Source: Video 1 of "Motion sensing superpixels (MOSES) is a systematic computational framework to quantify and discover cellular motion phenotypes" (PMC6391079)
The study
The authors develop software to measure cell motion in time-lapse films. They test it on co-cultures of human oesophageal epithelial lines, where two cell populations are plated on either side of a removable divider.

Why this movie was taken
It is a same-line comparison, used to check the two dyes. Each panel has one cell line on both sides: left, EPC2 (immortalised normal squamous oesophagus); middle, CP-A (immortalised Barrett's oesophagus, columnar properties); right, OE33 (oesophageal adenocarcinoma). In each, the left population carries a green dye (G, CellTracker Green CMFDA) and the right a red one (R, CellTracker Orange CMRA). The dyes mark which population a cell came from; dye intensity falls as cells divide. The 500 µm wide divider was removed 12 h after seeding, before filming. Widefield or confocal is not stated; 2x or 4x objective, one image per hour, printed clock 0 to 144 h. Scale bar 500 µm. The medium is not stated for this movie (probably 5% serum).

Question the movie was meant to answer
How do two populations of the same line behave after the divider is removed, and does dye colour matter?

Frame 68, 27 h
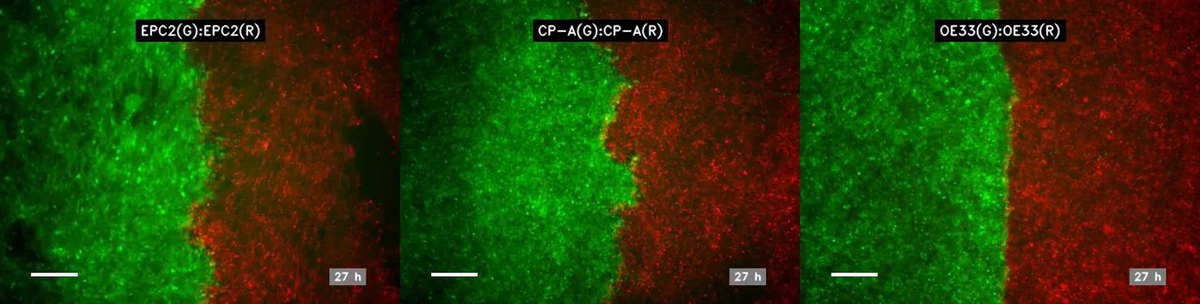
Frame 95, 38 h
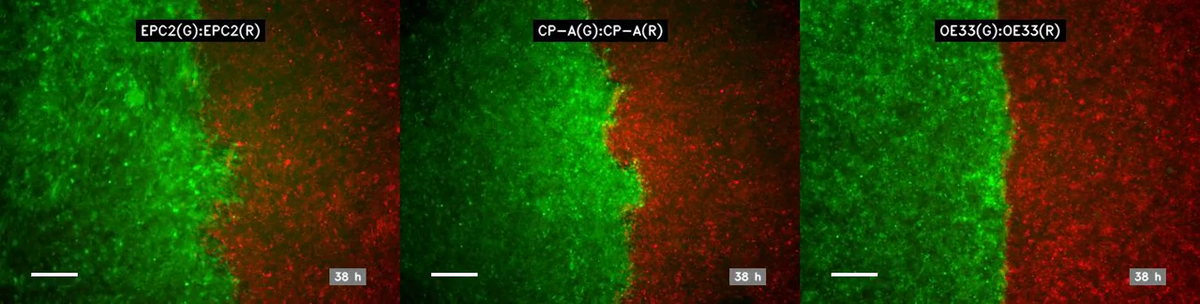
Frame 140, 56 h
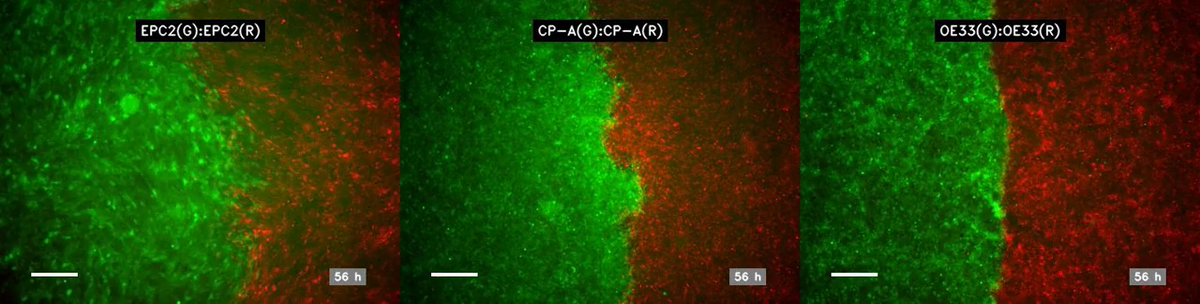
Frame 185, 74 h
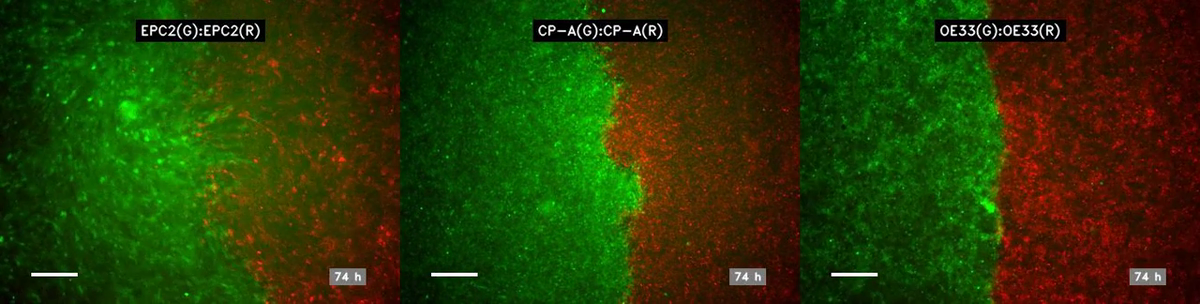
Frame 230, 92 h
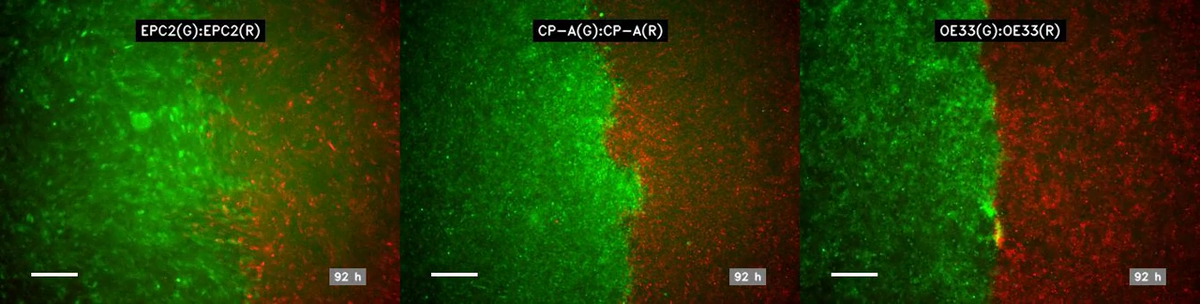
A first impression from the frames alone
The round EPC2 body stays put while the sheet flows, then travels once the sheet stops. Seen: between about 19 and 57 h the body holds nearly the same place while cells around it stream at 30-50 µm/h (notes). At 27-28 h a dark halo lies beside it. From about 92 to 144 h it moves several hundred µm past neighbours slowing to 1-2 µm/h. Inference: a loose aggregate resting on a flowing sheet should be dragged along, so the notes' single explanation (loose mass on top) fits the late phase better than the early one. The body may first be anchored to the substrate, acting as an obstacle that opens a gap in the streaming sheet, and later lose that anchorage and glide over the mature layer. The switch could report a change in what it adheres to, for example being undermined or lifted by the crowding sheet.

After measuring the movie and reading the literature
Cell clump held still, glided after sheet stopped
One round clump of cells about 0.2 mm wide stayed almost in place for two days while the cell sheet streamed past it, then slid about 0.7 mm across the sheet after the sheet had stopped; one clump in the neighbouring Barrett's-cell panel made a similar late slide.

In the normal squamous (EPC2) panel a round green clump, about 0.2 mm wide, lies within the green sheet. I removed repeated video frames, tracked it hour by hour and measured the motion of surrounding cells; the flow method recovered known shifts exactly. This is one clump in one film.

What was not tested comes first. The film has no depth information, so whether the clump sits above the sheet, and what drives its slide, is unknown. Two direct tests did not show cells passing beneath it: few bright spots crossed its outline (0-1 per window), and sheet texture under its late path did not persist, though its glow may interfere.

The observation holds. From 32 to 84 h the clump is slower than its neighbours in 46 of 52 hourly steps; from 92 to 144 h it is faster in 48 of 52. Over 28-68 h its net speed is 5-12 um/h while neighbours move at 25-41. After 92 h neighbours slow to 1.4 um/h while it slides about 0.7 mm, accelerating from 9 to 33 um/h. Two corrections: it had shifted about 150 um over 12-24 h, and it leaves at about 70 h, before the sheet has stopped.

The interpretation is partly supported. A solid anchored body should show only its own texture: synthetic opaque bodies followed the sheet in 0 of 120 steps, synthetic overlays in 92 of 120 (77%). The real clump did so in 37 of 52 (71%) at 32-84 h. Sheet cells therefore seem to overlap it, although a rolling or rearranging surface could look alike. Failure to be dragged needs no anchor.

From 24 to 32 h the result reverses: 2 of 8 steps follow the sheet, and at 26-30 h about half of the surrounding ring is dark, well above controls. The clump then probably excludes the sheet. It also rounds up while the sheet has other holes, so compaction or tearing fits as well as a brief foothold.

One clump in the Barrett's (CP-A) panel makes a similar late slide, 6.5 to 33 um/h over a sheet at about 1 um/h or less, also down then left. Shared direction makes tilt or fluid drift possible, but another CP-A clump stays put. Neither has an independent repeat; video 6 appears to show the same recordings.

The passages and figures examined, including those on EPC2:EPC2 motion, do not mention the clump. Single transformed cells migrating over a monolayer are known (PMC4514802). The motion is real, a loosely attached clump is likeliest, and the anchor-then-release switch is unproven. Confocal stacks at 27, 50 and 130 h and filming with the plate rotated would decide.

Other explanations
1. The first reader's switch: anchored to the substrate at 19-57 h, then released. About 12% for the whole interval. For: sheet streams past a nearly fixed body; gap and still texture at 24-32 h. Against: inside texture follows the sheet in 37 of 52 hours at k32-84 (0 of 120 expected for an opaque body), no halo after k32, and the body shifted about 150 um over k12-24. A foothold limited to about 25-32 h is not excluded.
2. Late glide by passive drift (tilt, gravity, convection): about 45% as cause of the glide. For: both gliding bodies go down then left and accelerate. Against: different timing, and one other CP-A body is still at 126-144 h. Not tested.
3. Late glide by active crawling or rolling: about 30%. For: single transformed cells migrate over a monolayer (PMC4514802). Not tested; protrusions not resolved.
4. Standing mound through which sheet cells pass: about 10%. For: sheet-like texture inside the outline. Against: glide over a static sheet.
5. Optical artefact (dust, drift, repeats): under 3%. Repeats removed; neighbours stay fixed during the glide.

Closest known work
Nearest opened: PMC4514802 (passages). Single transformed IAR cells seeded on a confluent IAR-2 monolayer migrate over it through E-cadherin adhesions, in bursts separated by inactivity; some invade to the glass and some attached cells are later extruded apically. Same: epithelial-derived cells moving over an epithelial layer, stop-go motion. Differs: single transformed cells. Left as new: one 200 um same-line aggregate not carried by a streaming sheet and then gliding on the arrested sheet.
Not opened, search abstracts only: PMC7723264 (keratinocytes bypass immobile hair follicles in mouse skin; same: obstacle in a migrating epithelium, differs: anatomical, in vivo). PMC11285874 (aggregates spreading on micropatterns with internal flow; no host sheet). PMC4081460 (ovarian spheroids and mesothelial monolayers; attachment, not motion over a flowing sheet).
Seven searches of titles and abstracts found no closer case.

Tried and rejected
1. Spot crossings through the outline vs 24 control outlines: 0-1 per window, controls median 0-3; counts against clear transit.
2. Sheet texture before and after the late passage: correlation near 0 or negative in 4 of 4 comparisons, below control median in each; inconclusive because of nearby glow.
3. Dark wake: 1 of 3 sites low (1st percentile), one mildly low (12th-15th), one bright (82nd-83rd); no consistent trail.
4. Inside-texture test at k92-144: 28 of 52 hours closer to the sheet, so not informative for the glide.
5. Inside-texture test at k24-32: 2 of 8, against an overlay; kept as a limit.
6. CP-A body before 42 h: at k22-32 it moved at 13.5 um/h with the sheet at 22, so no clear early hold; not claimed.
7. Video 6 as a repeat: appears to be the same recordings.

